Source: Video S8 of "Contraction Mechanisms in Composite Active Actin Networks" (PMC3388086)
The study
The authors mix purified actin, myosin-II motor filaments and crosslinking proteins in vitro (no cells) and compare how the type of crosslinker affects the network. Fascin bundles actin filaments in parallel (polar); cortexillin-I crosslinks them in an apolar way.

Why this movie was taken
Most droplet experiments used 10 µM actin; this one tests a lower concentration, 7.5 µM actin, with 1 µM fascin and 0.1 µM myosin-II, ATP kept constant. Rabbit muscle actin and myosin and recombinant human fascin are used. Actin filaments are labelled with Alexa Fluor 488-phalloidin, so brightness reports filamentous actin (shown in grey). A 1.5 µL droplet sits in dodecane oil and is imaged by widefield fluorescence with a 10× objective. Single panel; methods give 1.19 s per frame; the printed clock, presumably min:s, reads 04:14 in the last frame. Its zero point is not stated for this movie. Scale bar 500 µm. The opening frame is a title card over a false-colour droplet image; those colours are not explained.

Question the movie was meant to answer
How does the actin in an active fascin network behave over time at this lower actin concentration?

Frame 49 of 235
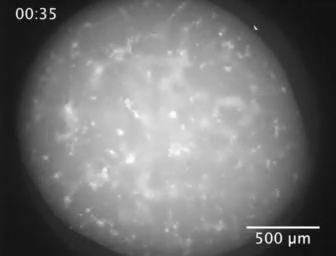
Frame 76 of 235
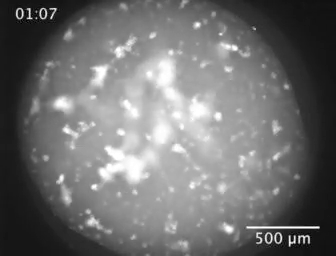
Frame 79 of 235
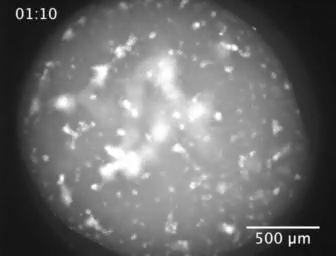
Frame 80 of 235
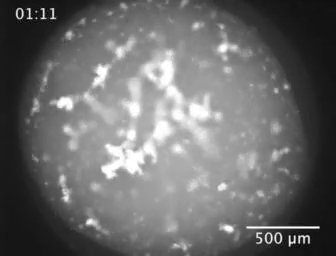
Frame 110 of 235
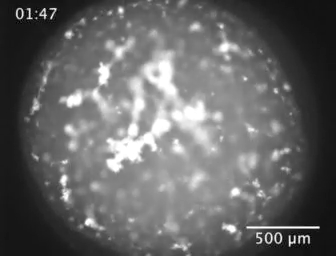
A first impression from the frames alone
Two contraction phases separated in space: interior first, rim about a minute and a half later. Seen: interior actin clusters converge by 100-150 µm up to about 01:07-01:20 while most rim foci stay put. Rim clusters then start moving inward from about 02:40 and most join by 03:12, when the interior has nearly stalled. Background knowledge: the notes say the same paper describes multiple contraction waves in fascin droplets at 10 µM actin, so waves alone are not new. The unusual part here is that the network is already broken into clusters, yet a second, spatially separate population contracts late. Inference: the rim layer may need longer to become linked, may be held by the oil interface until attachments yield, or may be recruited by tension from the interior. Refocusing on a curved shell could mimic part of the inward shift.

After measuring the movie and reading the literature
Actin clusters in centre, later whole outskirts contract
In one droplet of purified actin, fascin and myosin, some central clumps gather first while most outer clumps stay put; roughly 80-100 seconds later most tracked outer clumps, which had meanwhile brightened, are drawn inward, resembling the later contraction waves the authors report at higher actin.

First, the limits: this is one droplet, and the cause of the delay is untested. A test for mechanical linking before the late contraction came out negative: neighbouring outer foci moved independently (correlation 0.07-0.09) until contraction itself began.

At 10 µM actin a fascin-myosin network collapses as one body, followed by weaker waves. At 7.5 µM the first reader saw two contractions, centre first and rim later. Tracking confirms the order, with corrections.

In frames 45-79, 11 of 25 interior tracks moved more than 40 µm, against 18 of 77 outer ones. The largest interior shifts were 134-145 µm, but there was no coherent convergence, so phase 1 is local coalescence. At frame 79/80 the operator refocused, a step also visible in the authors' kymograph; phase 1 is seen in another plane. In the new plane outer foci stayed nearly still for about 70 frames (20 of 215 track windows over 40 µm), then in frames 161-195, 92 of 155 moved more than 40 µm inward or nearly so, while 9 of 45 interior ones did. Lower-left began first; the rest followed over about 30 s or more. Motion involves foci beyond about 500 µm, not just a rim, and some outermost foci are left behind. Continuous tracks, long after the refocus, argue against a focal illusion.

During the quiet interval, 35 of 36 measurable outer foci brightened, median 2.2-fold, without changing width. That is growth, not focus. Threads appear between foci by eye. I therefore favour late connectivity (0.55): the outskirts keep assembling until they can contract from their free edge. But contrast does not predict which sector starts first, and linking is not demonstrated. Release from the interface remains the main rival (0.25): several kymograph traces turn inward abruptly, though 0 of 37 moving tracks accelerated within 4 s and casein was added against sticking.

The 10 µM fascin movie shows repeated edge-to-centre fronts; the cortexillin, no-crosslinker and composite droplets do not. Interior-first order appears in none of these four.

The paper plots this experiment in Fig. S6D, where the late inward bend is plain, but the text I read says only that contraction persists at 7.5 µM. Its phase diagram covers 10 µM only. Extract droplets show the nearest sequence, central cluster then boundary-born waves, and purified fascin sheets contract from the boundary. What is left as new is modest: clustered outskirts of a dilute purified gel can still contract late. Three-dimensional repeats with and without interface passivation would decide the cause.

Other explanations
1) Release from oil/glass interface, 0.25: for - abrupt inward turns near frame 172 in several kymograph directions, 4-5 µm/s band speeds upper-left, 13/37 moving outer tracks with decay more than twice as long as rise, some foci left behind, and no correlated motion before onset. Against - 0/37 rose within 4 s (median rise 12 s, fall 20 s; smoothing limits resolution to a few seconds); peak times spread over frames 158-185 (10th-90th percentile); casein was added. Not excluded; may act with late linking.
2) Tension from the contracted interior, 0.08: against - inner clusters nearly stationary and outer bands speed up before inner ones; the five moving tracks at 285-500 µm with median onset 153 mean it is not fully excluded.
3) Focal plane cutting a curved shell: as the whole cause 0.04. Refocus precedes phase 2 by about 80 frames; foci are followed continuously along inward paths; brightening without narrowing argues against focal drift. Axial motion is unmeasured.
4) Drift, flow or spreading, 0.03: whole-frame drift is under 0.6 px per 4 frames and motion converges from opposite sides.
5) Other or mixed cause, about 0.05.
Separate caveat: phase 1 and phase 2 sample different planes, so the early rest of the rim is partly a comparison across depths; the quiet interval and late onset are within one plane.

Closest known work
PMC3388086 (opened): same system; multiple waves in 10 µM fascin droplets and the gel-growth explanation. Differs: one coherent gel contracts first from the rim.
PMC7295813 (opened, passages): nearest in order of events; extract droplets first contract into a central cluster, then new networks form near the boundary and contract inward as periodic waves. Differs: extract with Arp2/3; one central body; repeated waves.
PMC6018151 (opened, passages): purified actin-fascin-myosin sheets; contraction always begins at the free boundary, velocity falls linearly to the centre. Differs: no earlier interior clustering phase in the passages read.
PMC3162599 (opened, passages): low-density fascin networks, separate clusters move in synchrony over hundreds of µm, attributed to weak far-reaching connectivity. Differs: no droplet or radial order.
PMC5067607 (opened, passages): boundary force balance steers a light-activated contraction. Differs: single phase.
PMC7173961 and PMC5007339: abstracts only.
Left as new: in one purified fascin droplet below 10 µM, local interior clustering followed by late inward contraction of the already clustered outskirts.

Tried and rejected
Block PIV for phase 1: no coherent convergence (R2 at most 0.05); spot tracks used instead. Linking tracks across the 79/80 refocus was rejected. Jumps at 168/169 and 175/176: shift 0.25 px or less and correlation 0.95-0.97, no second refocus. Spot size against motion in phase 2: small spots 104 µm, larger 26-46 µm, confounded with depth, not used as evidence for two materials. Depletion of background as a wave marker: declines smoothly, bleaching not separable. Velocity correlation as proof of linking before onset: negative. Sector contrast as predictor of onset: not predictive. Recoil-like onset as proof of release: 0/37 within 4 s. Cannot be run here: 3D tracking, interface passivation, second 7.5 µM droplet.

